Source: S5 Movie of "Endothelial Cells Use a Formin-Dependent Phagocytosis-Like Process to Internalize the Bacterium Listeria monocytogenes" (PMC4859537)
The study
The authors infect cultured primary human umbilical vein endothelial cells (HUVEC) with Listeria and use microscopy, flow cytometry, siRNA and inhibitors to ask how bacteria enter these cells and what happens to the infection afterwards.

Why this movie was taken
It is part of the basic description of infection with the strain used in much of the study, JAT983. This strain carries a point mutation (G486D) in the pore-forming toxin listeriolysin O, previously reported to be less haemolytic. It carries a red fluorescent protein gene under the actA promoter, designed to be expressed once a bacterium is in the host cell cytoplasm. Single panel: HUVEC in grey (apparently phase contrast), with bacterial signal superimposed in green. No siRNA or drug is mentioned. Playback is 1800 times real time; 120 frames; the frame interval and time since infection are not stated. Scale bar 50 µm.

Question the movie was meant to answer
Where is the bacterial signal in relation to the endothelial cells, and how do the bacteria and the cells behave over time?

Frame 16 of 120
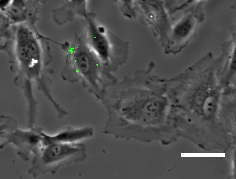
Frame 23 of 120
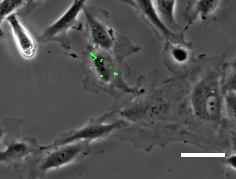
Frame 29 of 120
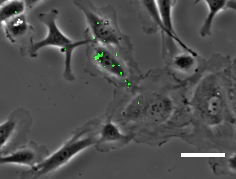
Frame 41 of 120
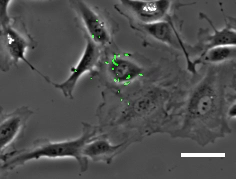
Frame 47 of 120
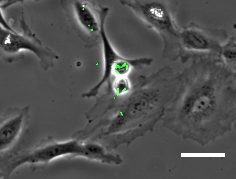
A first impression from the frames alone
Sparse infections barely grow while the dense host fills, although all carry the actA reporter. Seen: the broad cell goes from about one spot (frame 14) to about five (68) and about six (120), and the later spots appear from the infected neighbour's side. The migrating cell holds two spots from about 66 to 89 and three from 92 to 120. The flat cell keeps one faint spot from about 44 to at least 106. Over the same period the first host and its richer daughter fill with bacteria. In the broad cell the spots stay close around the nucleus for tens of frames (about 68-99). Established: low listeriolysin activity has been linked in macrophages to slow-growing Listeria in spacious phagosomes. Inference: a weakened toxin could leave two populations, one free and growing, the other retained in leaky or re-formed vacuoles with the reporter still on. Autophagy, dormancy, and births balanced by loss are alternatives. Fluorescence here may not mean free cytosolic growth.

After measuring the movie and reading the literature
Few Listeria in neighbours seem static; growth difference unproven
In one of three lightly infected cells examined in a single field, five Listeria stayed five for a long stretch while the signal in the heavily infected neighbour about doubled, but the difference depends on the stretch chosen and is not statistically secure, and nothing in the movie shows whether the bacteria were trapped, dormant or dividing and being lost.

The tests this claim needs most cannot be run: there is no vacuole or actin marker, no wild-type toxin movie of this length, and bacteria are only one to three pixels long. The test that could be run, whether growth differs between sparse and dense cells whatever the window and threshold, did not clearly support the claim. At 69-101 the broad cell's rate is lower than the dense daughter's (0.64 against 2.09 per 100 frames) but the ranges overlap. At 85-101 the order reverses. Only 60-101 separates them, and not at higher thresholds.

What is seen is narrower. In 1 of 3 sparse cells, the broad one, five spots at frame 68 are still five at 99-101. Most earlier additions come from the infected neighbour's side. The second sparse cell, the migrating one, counts against the claim: it keeps two spots to 88, but its signal then rises from about 1.8k to 4.6k or more and one spot enlarges, by growth or by a gain from the dense cell it touched. The third, the flat cell, has one spot too faint to interpret. The dense daughter itself pauses between 50 and 72. Over 53-113 the broad and dense cells both gain about threefold in signal, arrivals included in the broad cell. Five bacteria over 33 frames should give three or four births, and seeing none or one has a chance of 0.11-0.22.

Starting sparse does not prevent growth: the first host began with few bacteria and doubled its signal in about 20 frames. A spot on the substrate stays near constant, so gain and bleaching do not make the pattern.

The plain reading is a few bacteria arriving by spread, with chance and ordinary variation in growth (about 65%). Births balanced by loss (15%), a real non-growing cytosolic state (8%) and vacuolar retention (7%) remain open. The red reporter cannot choose between them, since a bacterium from a donor's cytosol brings its protein with it. Staying near the nucleus does not show enclosure.

The source paper presents the movie as transfer followed by motility. Its S2 Fig shows uneven bacterial density among infected cells, and S3 Fig mean density against cell number, at fixed times; growth per cell is not followed. The nearest opened paper shows non-replicating Listeria beside replicating ones in macrophages, including cytoplasmic ones; slow vacuolar forms after spread are known in epithelial cells. What remains new is one flat count in one endothelial cell, too little to argue for two populations.

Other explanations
1. Births balanced by loss or onward export, about 15%. For: transient spot at 74; the dense cell's pause. Against: few visible losses at 75-99.
2. A real non-growing state in the cytosol (variation between bacteria or host cells), about 8%. For: published in macrophages. Against: one cell, five bacteria.
3. Retention in a secondary or autophagic vacuole because the toxin is weak (first reader's idea), about 7%. For: spots stay beside the nucleus; step relative to the group 1.1 px per frame, against 2.6 px in the early host (rough pairing). Against: no membrane marker or wild-type comparison; the paper reports escape, motility and spread by this strain. The reporter is not evidence: bacteria from a donor cytosol bring their red protein with them (inference).
4. Measurement alone (merged siblings, debris), about 5%. The migrating cell's enlarging spot and the flat cell's faint spot point this way. Against: broad-cell total signal is also nearly flat at 69-101.

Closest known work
Nearest: PMC10478088 (opened in part). Macrophages, single-bacterium live imaging with actA and hly reporters: only some bacteria replicate; part of the non-replicators are LAMP1-positive, part cytoplasmic; some express the reporters. Same: static beside growing bacteria. Differs: macrophages, primary uptake, wild-type toxin, many events. Left as new: only that a similar static count is seen after spread in 1 HUVEC cell with the G486D toxin.
PMC5708623 (opened in part): slow or non-replicating vacuolar forms after spread, over days, ActA off.
PMC12421892 (opened in part): delayed secondary-vacuole escape and smaller foci without LLO; LC3/LAMP1 vacuoles without phospholipases; HeLa.
PMC11838505 (opened in part): growth slows in old foci and spread renews it, the opposite direction.
PMC7580998, PMC6363384 (abstracts only).

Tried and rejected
My first version called the observation confirmed on fitted doublings of 156 and 34 frames at 68-101; the window and threshold test does not uphold that as a secure difference, and the claim is narrowed. Imaging artefact: rejected. "A low dose cannot grow": rejected by the original host. Absolute doubling time: not given, frame interval unstated. S2 against S3 as mutant against wild type: rejected because S3 fades. 10-frame displacement (median 3.4 px): unused, merging corrupts pairing. Peak counts undercount merged bacteria. Poorer daughter: not measured, overlaps other cells. Tests that cannot be run here: vacuole or F-actin markers, wild-type toxin at this time scale, a constitutive label, resolved lineages.

